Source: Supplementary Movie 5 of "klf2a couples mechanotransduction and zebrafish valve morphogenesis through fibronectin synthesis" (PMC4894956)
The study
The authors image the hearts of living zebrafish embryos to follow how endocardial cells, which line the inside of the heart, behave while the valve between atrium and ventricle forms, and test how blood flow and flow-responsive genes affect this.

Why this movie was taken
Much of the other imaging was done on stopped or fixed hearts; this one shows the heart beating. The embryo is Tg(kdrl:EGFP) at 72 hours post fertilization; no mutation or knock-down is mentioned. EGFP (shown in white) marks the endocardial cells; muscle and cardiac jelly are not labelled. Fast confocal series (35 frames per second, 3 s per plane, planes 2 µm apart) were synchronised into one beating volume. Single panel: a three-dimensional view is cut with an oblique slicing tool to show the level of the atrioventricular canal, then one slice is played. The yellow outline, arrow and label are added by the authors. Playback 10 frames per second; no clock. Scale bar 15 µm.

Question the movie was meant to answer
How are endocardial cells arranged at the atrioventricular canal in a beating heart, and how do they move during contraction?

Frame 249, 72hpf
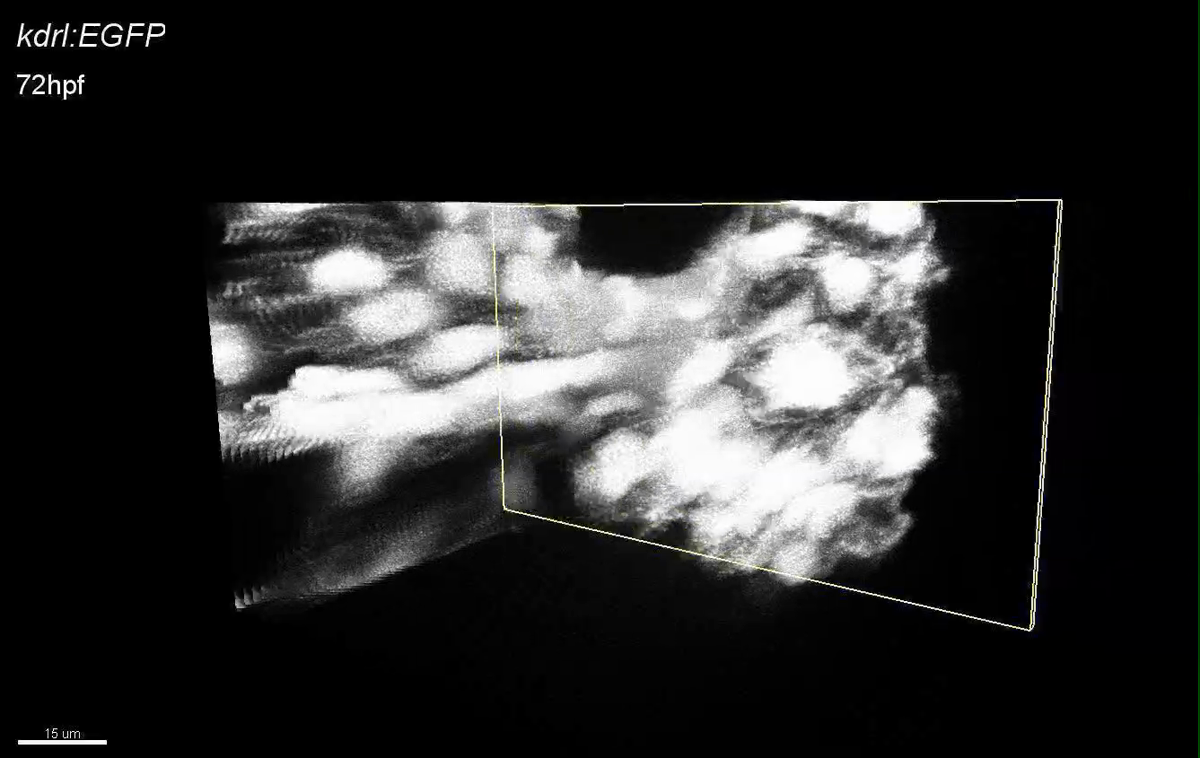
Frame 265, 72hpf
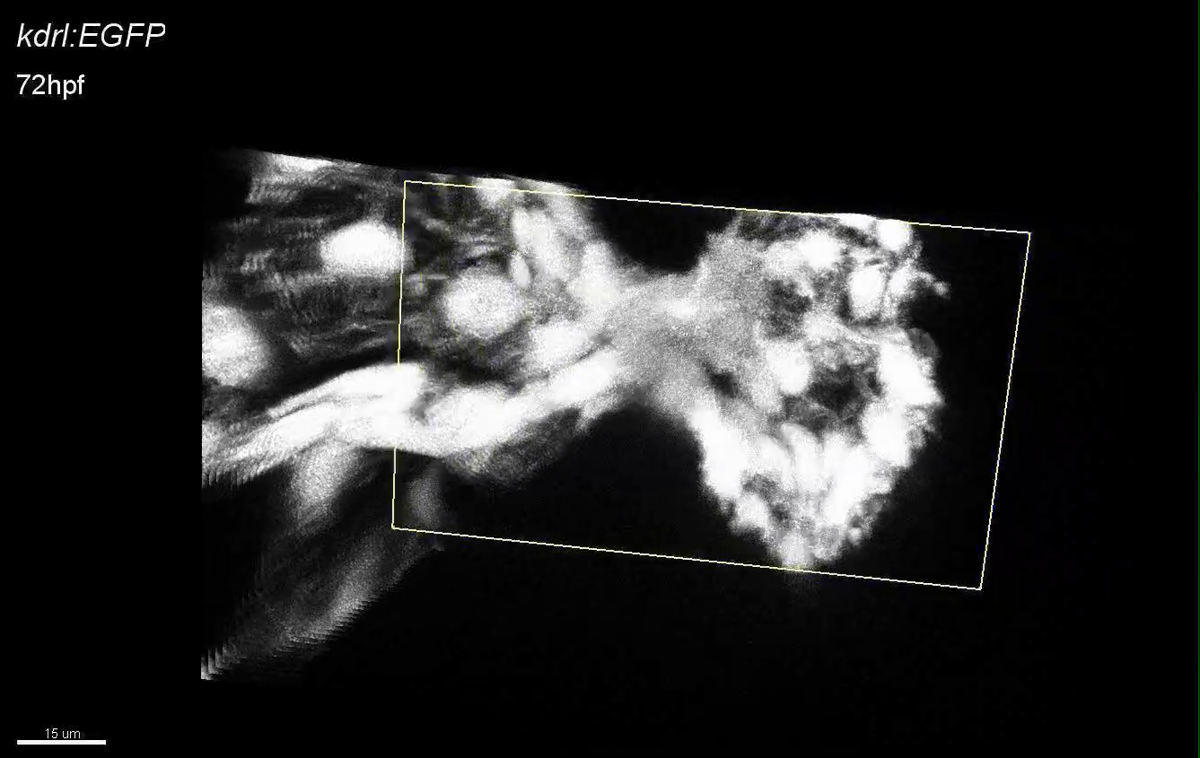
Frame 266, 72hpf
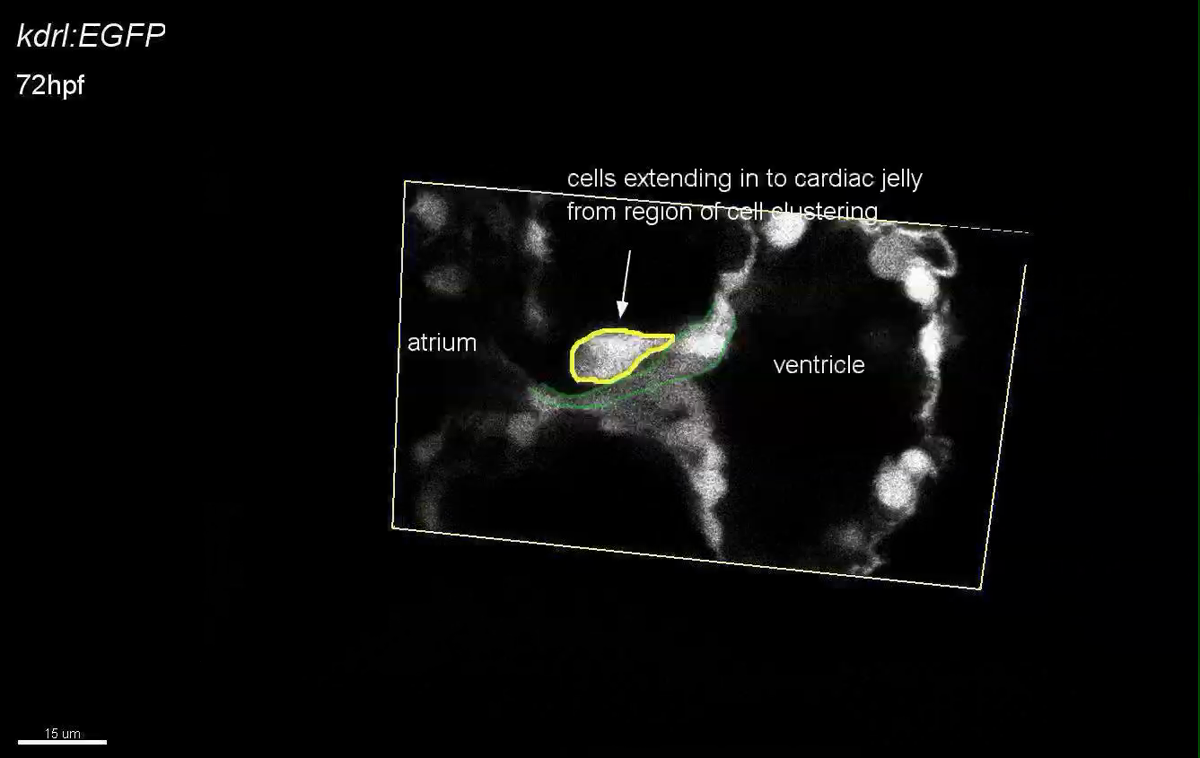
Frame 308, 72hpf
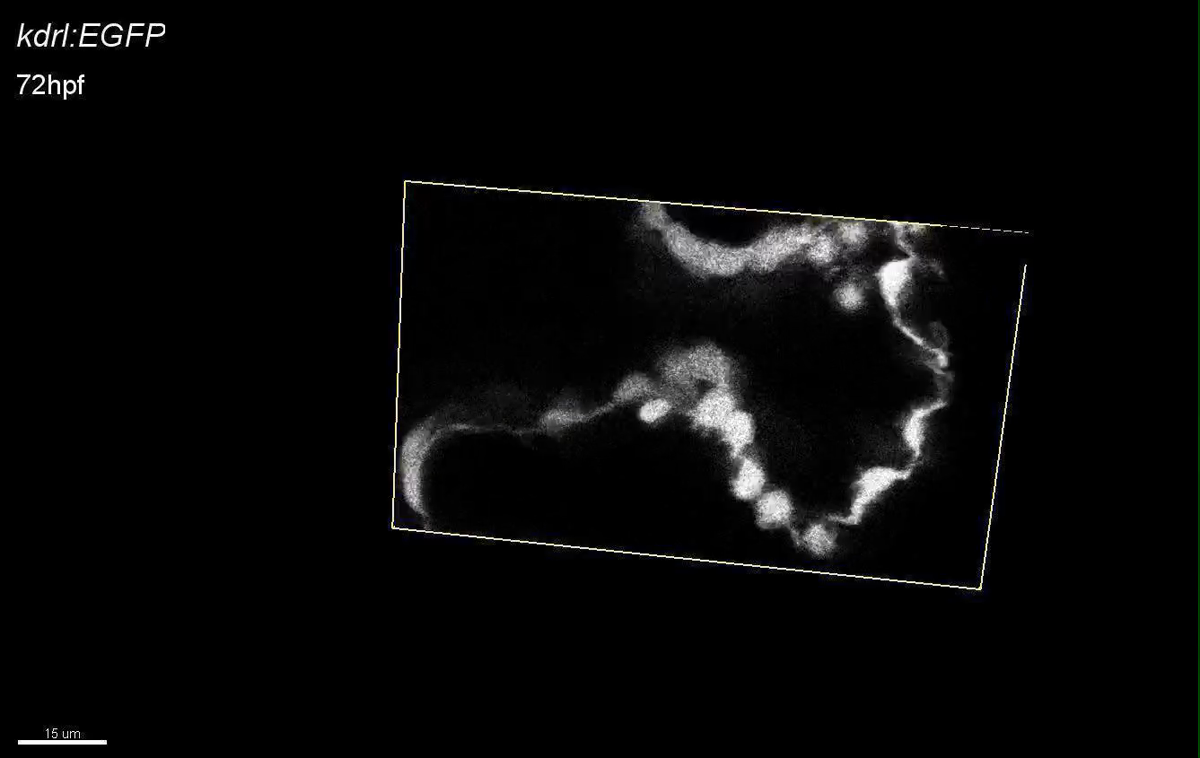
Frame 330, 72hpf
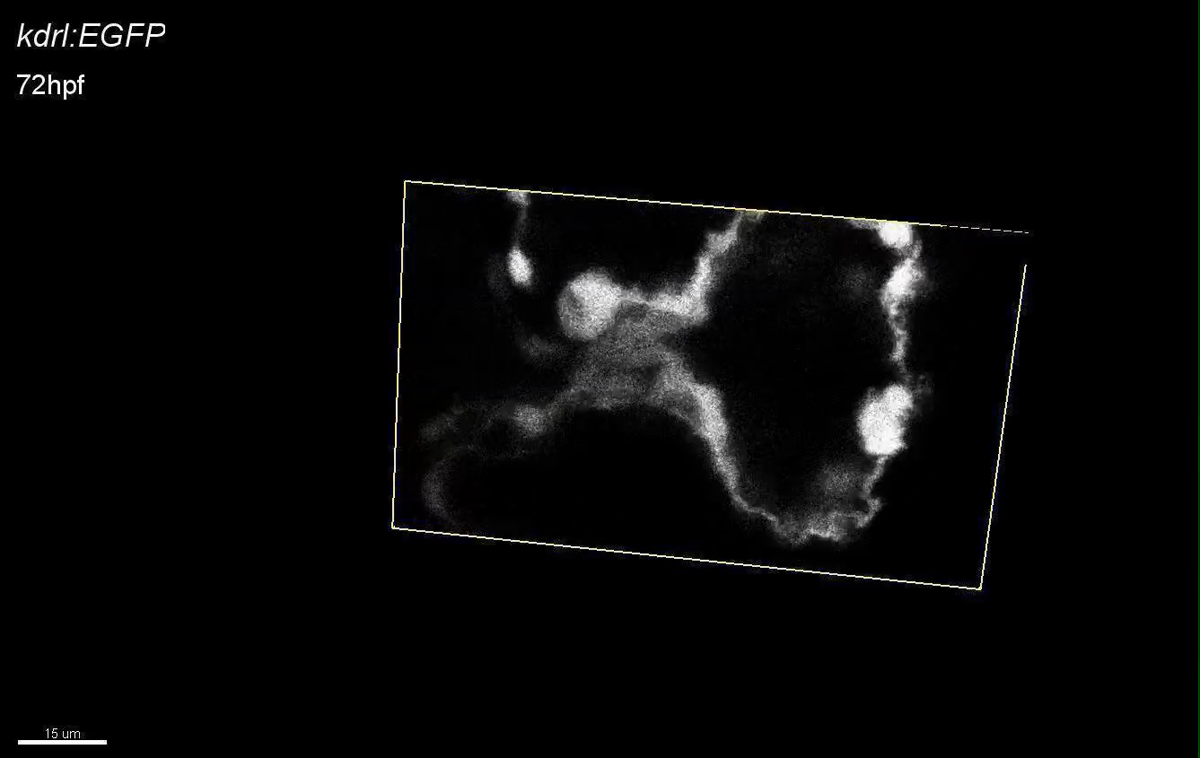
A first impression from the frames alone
The jelly-side protrusion changes shape and posture with every beat. Seen: with the canal sealed during ventricular contraction (about frames 292, 301, 330), the protrusion is a round body standing off the lining on a thin stalk. When the canal has just closed with the ventricle nearly full (266-273, 311), it is more oval and lies along the lining. At full opening (308) it cannot be distinguished from a smooth thick band. Known: cells entering the jelly from the superior canal are described as an early step in building the leaflet's second layer; the authors label this one. Inference: a cell invading the jelly may be strained, flattened and released with each beat, so it could sense deformation as well as flow. Its thin neck could be partly a result of closure pushing jelly and body outward. Leaving the plane or the section's edge at opening is a serious alternative.

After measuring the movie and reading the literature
Stalked valve-forming cells rock with each heartbeat
In one beating fish heart, a knob of cells growing into the jelly behind the future valve rises about two micrometres beside its stalk as the ventricle contracts, in all four contractions filmed, but this movie does not show that the cells themselves are squeezed.

The claim that the cells change shape with each beat did not survive a second measurement. What holds is that they change posture.

At 72 hours a knob of endocardial cells hangs in the cardiac jelly behind the upper wall of the canal, joined by a thin neck to the ventricular edge. The cine part repeats every 13 frames with different noise in each beat. Just after closure the knob's top stands 1.57±0.10 um above its neck; as the ventricle contracts it reaches 3.71±0.28 um. This rise is seen in 4 of 4 contractions and at all four thresholds tried, with no overlap between early and late phases. It is one body in one embryo, measured along the image vertical, so tilting of the neck and wall together is not separated from bending at the neck.

Shape is different. A watershed outline suggested oval becoming round, but a threshold outline over nine settings found sectional area flat and aspect ratio nearly flat while the canal is sealed (agreeing with). The oval look comes largely from including the neck. From the other side of the plane the knob is round and stalked, apparently near the phase at which the front section looks oval; that phase match is my inference from landmarks.

At opening the knob is lost for about two frames and returns, in 3 of 3 openings, with the lining lifted to the edge of the section. It could be flattened there, tilted, or simply out of plane. Only the full stack could decide, and it is not supplied. Strain and sensing are therefore untested.

A neck made by closure is unlikely: static 72-hour images in Fig. 2h and the klf2a+/+ stack have the same round body and narrow neck. None of the three other movies viewed shows a beating heart.

The authors made this movie to show 'the motion of these EdCs within the cardiac jelly during heart contraction', report n=3 for the arrangement, and say the connection to the wall is clear on contraction. Figures 1-3 show static images only. The nearest paper opened, PMC8794269, images the same valve through the cardiac cycle and picks the moment when its cells are 'least compressed'. Two earlier imaging papers could not be read. What is left is a small measurement of a motion the paper already shows.

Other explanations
1. The cells are truly flattened and released each beat (dominant about 15%; some strain at opening or closure about 45%). For: watershed aspect trend, lens-like look at 311/324, and a later paper that chooses the phase when valve cells are 'least compressed'. Against: flat area and near-flat aspect in sealed phases.
2. The neck is made by closure pushing the body outward (about 10%). Against: Fig. 2h at 72 hpf (static image, taken from the background to be a stopped or fixed heart) has a rounded body on a narrow neck, and so does the static klf2a+/+ stack. Whether contraction helped form it is untested.
3. Synchronisation error between planes 2 um apart in an oblique slice (about 5%). The change is smooth in time, but a fixed phase error between planes would also repeat, so repetition does not exclude it. 13 samples per beat blur fast phases.
4. Several cells, with different ones cut at different phases (about 40%, compatible with the best explanation). For: the authors' label says 'cells', and internal clefts vary. No nuclear label in this movie.

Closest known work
PMC8794269 (Chow et al. 2022), opened in passages, the nearest paper opened. Same: superior valve in beating zebrafish hearts, reconstructed over the cardiac cycle; cells extending into the jelly at 48-63 hpf; beating and stopped hearts compared; images chosen when valve cells are 'least compressed', so cyclic compression is taken as given. Differs: membrane-label volumes, question is delamination; no posture of a stalked body through the beat in the passages read. Left as new: only the measured rise of about 2 um in one body.
PMC4894956 (source), opened: shows and states the motion.
PMC13101866 (2026), opened in passages: mechanical control of endocardial volume over development, not within a beat.
Scherz et al. 2008 (seen only as a reference; not opened) and Pestel et al. 2016 (PMC4920173, not in the open collection) could not be checked and may describe this motion.

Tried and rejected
My first reading that sectional area falls 30% and recovers was withdrawn after the threshold sweep found it flat. Watershed outlines fail at opening and vary with neck inclusion. Threshold outlines merge body and lining at phases of opening and first closure. Registration of the mirrored rear view to each phase returned nothing and is not used. Frames 266-273 count as one held image, not several observations.

